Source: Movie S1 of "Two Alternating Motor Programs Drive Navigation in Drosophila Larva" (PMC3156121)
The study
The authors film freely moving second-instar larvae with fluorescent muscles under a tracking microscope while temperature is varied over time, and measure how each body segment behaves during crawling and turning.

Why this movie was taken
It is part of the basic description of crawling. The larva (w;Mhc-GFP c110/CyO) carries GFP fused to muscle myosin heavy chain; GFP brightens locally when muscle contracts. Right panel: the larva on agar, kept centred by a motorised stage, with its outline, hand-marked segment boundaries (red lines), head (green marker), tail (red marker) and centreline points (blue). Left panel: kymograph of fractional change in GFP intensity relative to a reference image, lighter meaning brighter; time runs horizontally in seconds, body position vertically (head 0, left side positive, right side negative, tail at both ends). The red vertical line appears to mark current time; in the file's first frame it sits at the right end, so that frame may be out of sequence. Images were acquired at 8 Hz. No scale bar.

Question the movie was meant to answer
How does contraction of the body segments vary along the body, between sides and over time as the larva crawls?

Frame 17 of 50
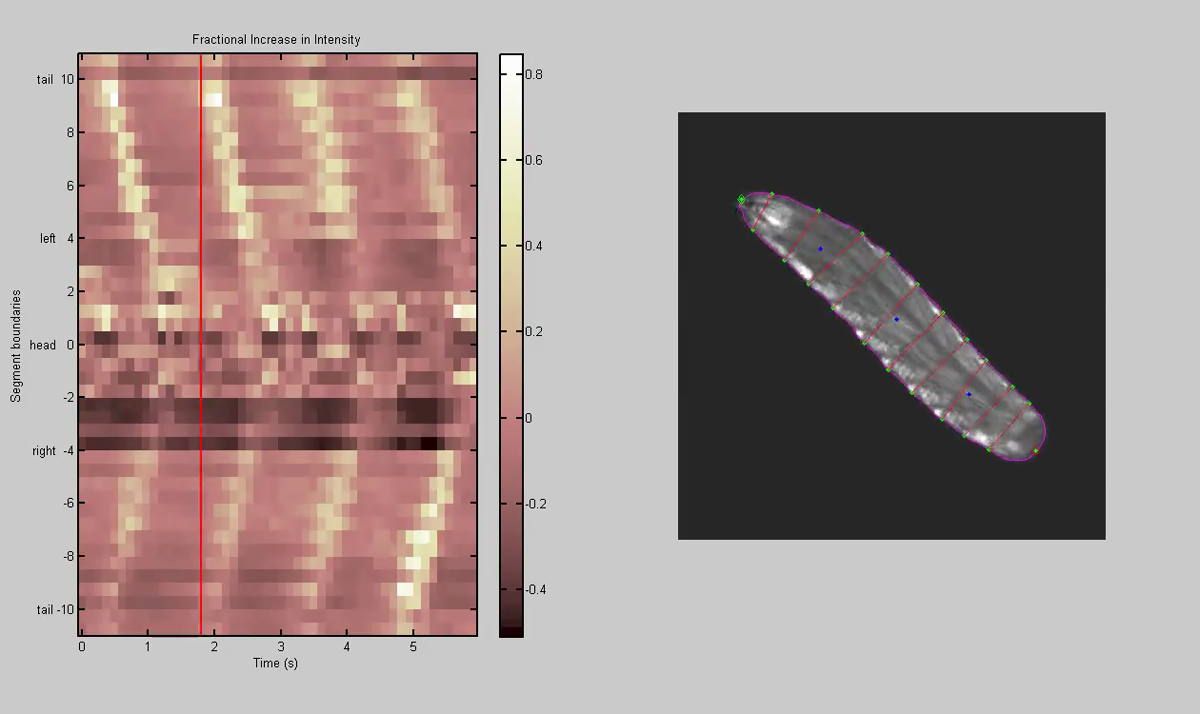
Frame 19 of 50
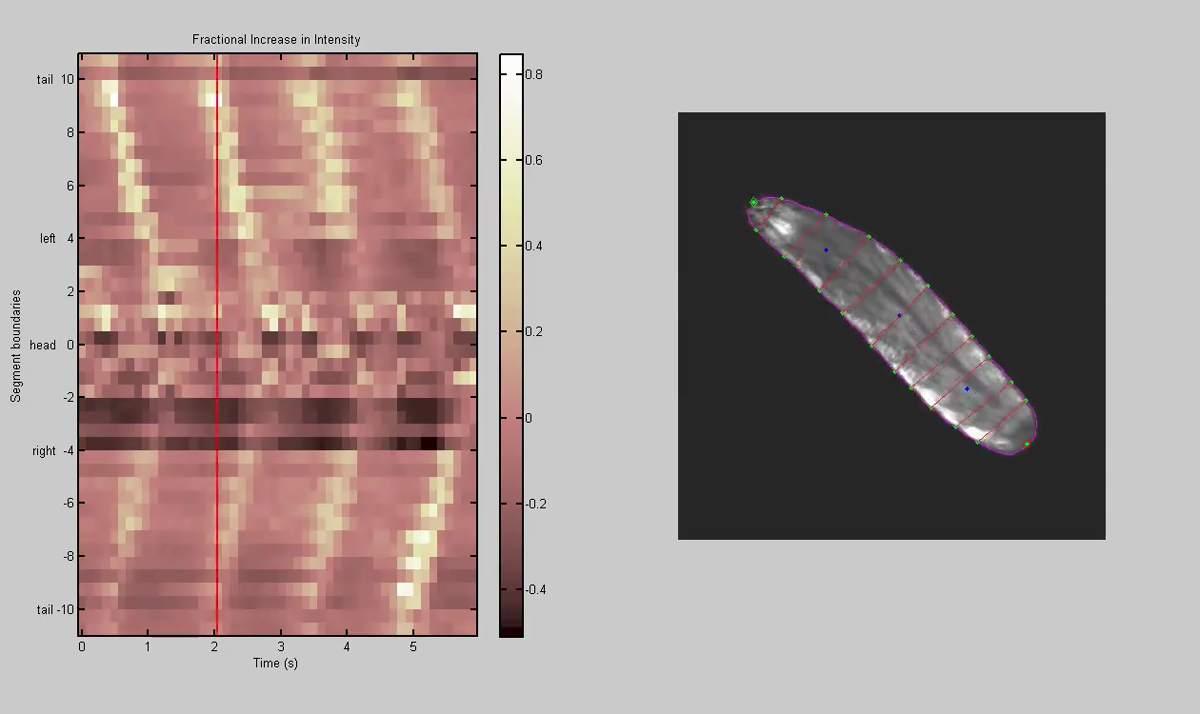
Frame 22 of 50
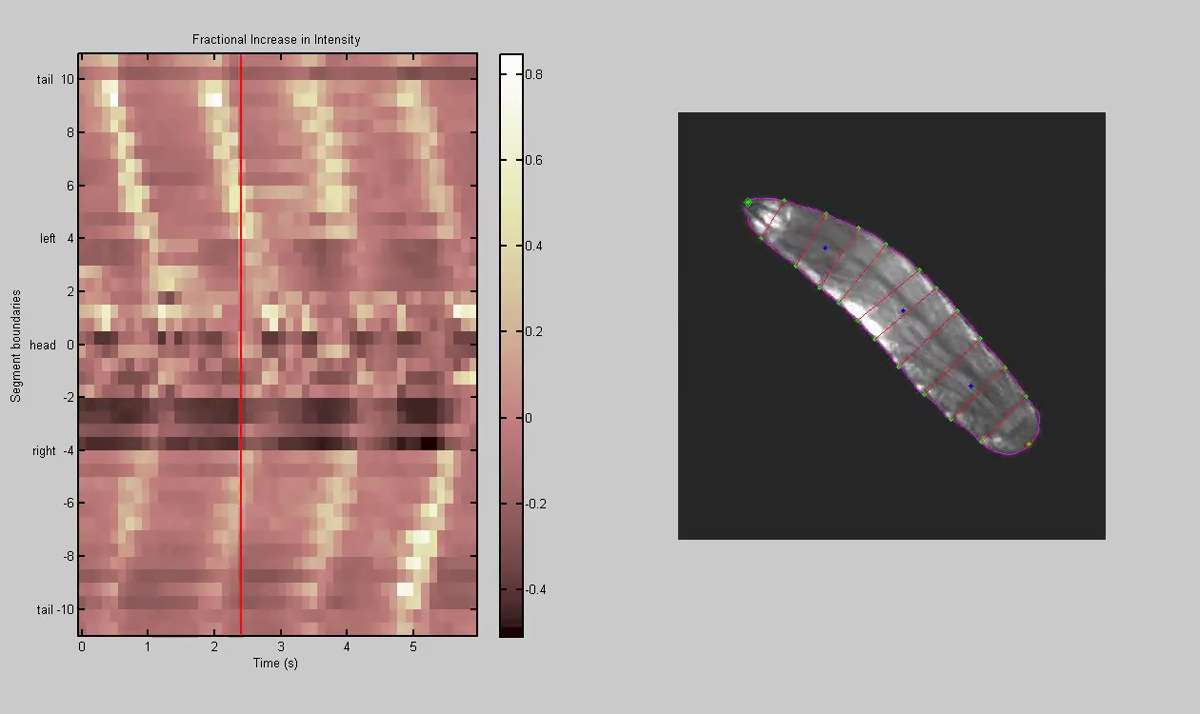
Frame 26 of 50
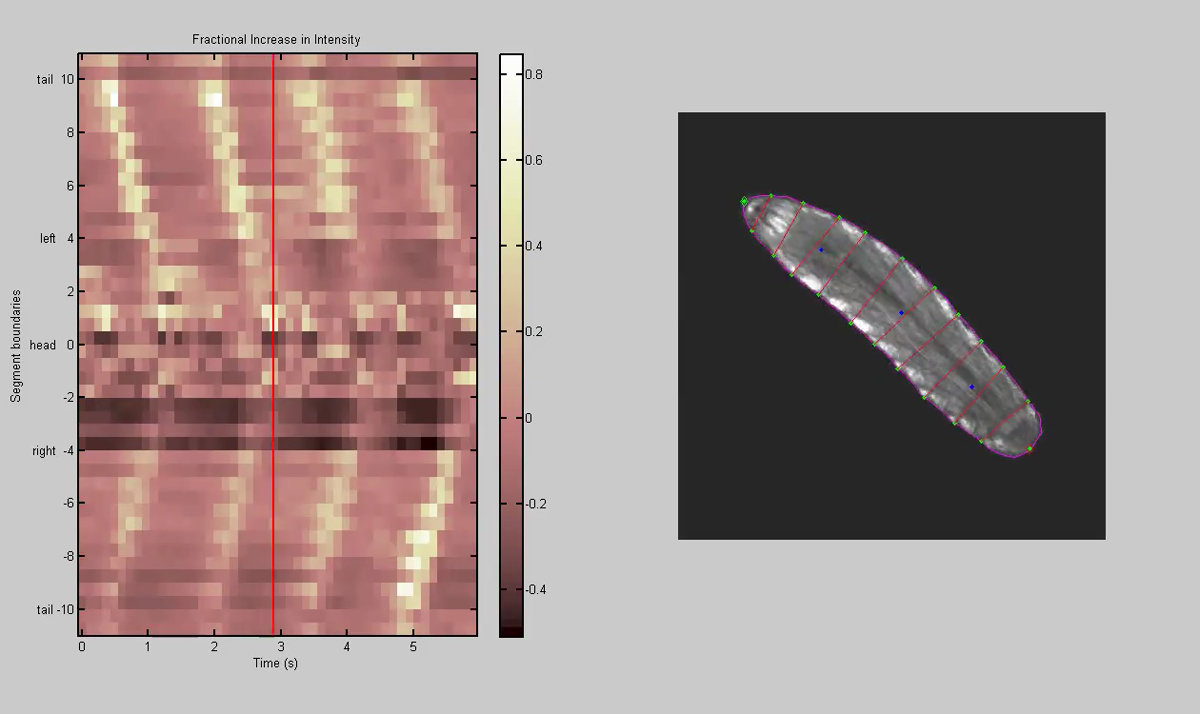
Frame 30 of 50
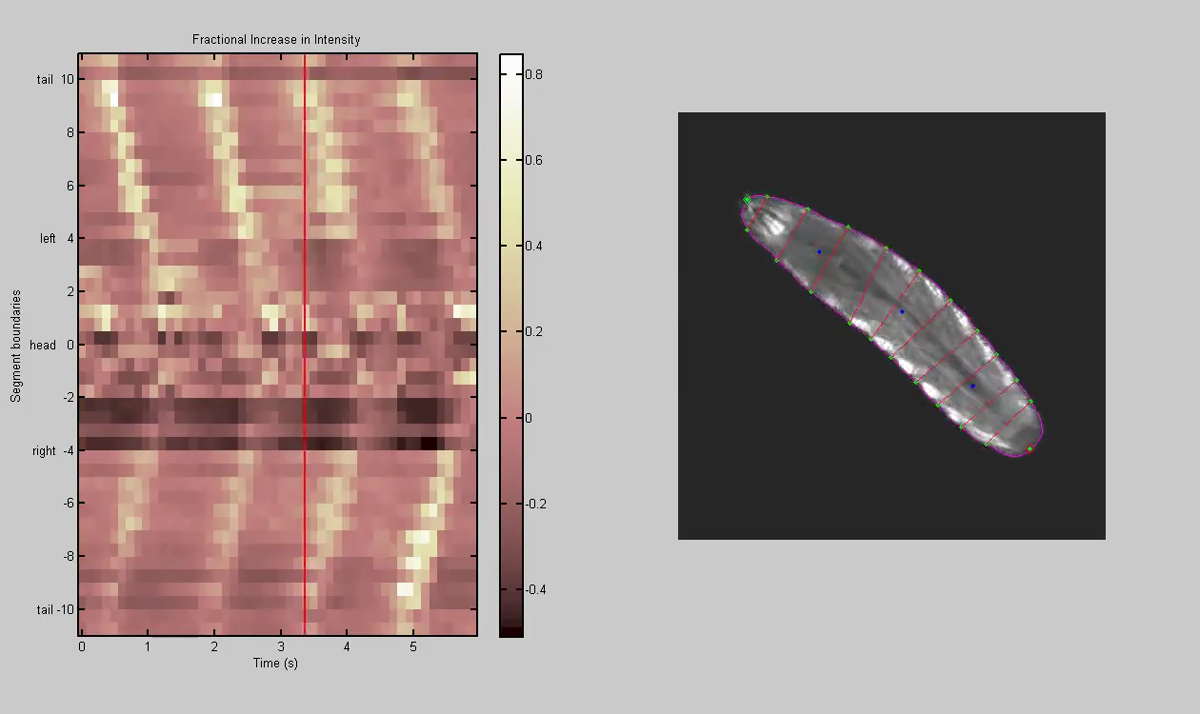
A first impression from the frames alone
The tail restarts while the anterior muscles are letting go. Seen: at frames 17-19 the rearmost muscles brighten and shorten while left muscle behind the head is still bright and then fades. At frames 41-42 the segments behind the head dim and stretch in about one sample as the tail is recruited. The abdomen is quiet between waves. At the third restart (frames 26-30) the front has mostly released first, so the coupling looks loose. Inference: release of the front may permit or trigger the next wave through proprioceptive feedback or mechanical pull, or a central timer may set both events. The body shortens at this moment, so head and tail simply advancing together does not explain it.

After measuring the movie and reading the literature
Larva's tail contracts as its front lets go
In a crawling fly larva each new tail contraction builds up while the muscles behind the head are fading, but the tail can begin while the front is still strongly contracted, and after head sweeps the front can relax for seconds before the next tail wave, so the movies do not show that one triggers the other.

The tests that would show whether letting go of the front starts the next stride cannot be run on these movies: holding the anterior segments, silencing proprioceptors, or timing many strides. The tests that could be run mostly came out against a trigger or a gate.

What is seen is real. As a larva crawls, contraction sweeps from tail to head. In Movie S1 the T3 and A1 muscles fall to half brightness within one frame (0.12 s) of A7 rising to half, at 4 of 4 restarts; a second estimator gives 2 of 3. Raw pixels without hand marks show the same, including the one-sample switch at frames 41-42. At frames 41-43 front segments lengthen while A5-A7 shorten. Across Movies S1-S4 the front was fading at 12 of 12 scored restarts.

Two details change. The front peaks about half a second before the tail and fades gradually at every restart in S1, not just the third. And the abdomen is not wholly quiet.

Release is not a sufficient trigger: in S4 the front lets go twice, about 5 and 2.6 seconds before the next tail wave, and in S3 lags are 4-7 frames in 3 of 3 restarts. It is not a strict gate either: in 5 of 12 restarts the tail had begun while the front was at 60-92% of its peak. The shift test was suggestive in S1 and S2 (p = 0.02, 0.03) but not in S3 or S4 (0.23, 0.10). How long the front took to release did not significantly predict the tail's delay (p = 0.13 for 12 restarts, 0.09 without pauses). One result favours coupling: within movies, tail time scatters less about front release (0.56 frames) than about a fixed period (1.52), in 7 restarts chosen after the fact; pooled across movies the advantage disappears (1.71 against 1.70). A caution: the paper's A7 brightness barely tracks A7 length (r2 0.01).

The ordinary account is the published piston phase. Pehlevan and colleagues already modelled tail contraction stretching the head segment and an assumed T2-to-A8 signal that starts the next wave; Sun and Loveless and their colleagues use similar head-tail coupling. Liu and colleagues tie the interval between waves to a central circuit, and isolated cords make waves.

The source paper plots the overlap for this larva in Fig. 3 but does not discuss it. Confirmed, familiar, cause undetermined.

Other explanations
1. Front release as a sufficient trigger: about 3%. Against: in S4 the front half-releases at columns 19.7 and 41.1, with the next tail wave at 63.0 (about 5 and 2.6 s); S3 lags 4-7 frames.
2. Front release as a strict gate for the tail: about 5%. Against: at 20% tail rise the front was still at 0.60-0.92 of its peak in 5 of 12 restarts (S1 0.84, 0.64; S2 0.60, 0.83, 0.92). A graded, permissive influence is not excluded, about 20%. For: after dropping each movie's first scored restart, within-movie residual SD of tail time is 0.56 frames from front release, against 1.52 for a fixed period and 0.91 from the A5 peak (n = 7, about 4 degrees of freedom, post hoc). Against: pooled across movies release is no better (1.71, against 1.39 from A5 and 1.70 for period), and release duration does not significantly predict tail delay (r = 0.48, p = 0.13, n = 12; r = 0.50, p = 0.09, n = 9 without pauses).
3. Central timer or descending drive sets both: about 50%, compatible with passive stretching. For: isolated cords make waves and interwave activity. Against a strictly fixed period: S3 intervals 12.8 and 15.9, S2 10.9-13.3.
4. Shared phase without coupling (transit time near stride period): cannot be excluded with 12 restarts.
5. Artefact of hand marks or display: rejected for S1 by raw pixels and frame check; not rechecked in raw pixels for S2-S4.

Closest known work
Nearest: PMC4959844 (passages opened), Pehlevan 2016: same phenomenon and same hypothesis. Piston phase with concurrent head and tail motion; tail contraction stretches the head segment; assumed T2-to-A8 neural and proprioceptive coupling starts the next wave. Differs: a model, no measured thoracic release times in the passages read. Left as new: only release-to-tail lags in 12 restarts, too few to establish anything.
PMC9199175 (passages opened), Sun 2022: a wave reaching the head forces the tail forward and induces A8 contraction; initiation remains open.
PMC6636753 (passages opened), Loveless 2019: a wave ending at the head moves the tail and starts a new wave.
PMC10409504 (passages opened), Liu 2023: interwave duration varies with speed under a central inhibitory circuit; posterior longitudinal muscles contract in the interwave.
PMC3616270 (passages opened), Gjorgjieva 2013: abdomen only.
PMC4637366 (passages opened), Pulver 2015: isolated-cord waves start at A7-A8/9 and persist after segment ablation.
Heckscher 2012 and Simon 2010 seen only as cited.

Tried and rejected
Lagged correlation of front fall and tail rise (front leading about 3 frames, 0.48-0.64): driven by shared periodicity. Faint backward-sloping stripes in my raw kymograph: probably fixed landmarks drifting in a head-anchored frame; the segment-anchored kymograph has no matching wave, so not reported as a reverse wave (inference). Strict-gate reading, kept in my first draft: withdrawn after a check. T1 was not used: brightness there does not track length (r2 0.04). S5: not scored for lag, because of a weak tail rise at columns 28-36 and because the paper counts one wave between its sweeps. The needed experiment (hold anterior segments, silence proprioceptors, many strides at several temperatures) cannot be run here.

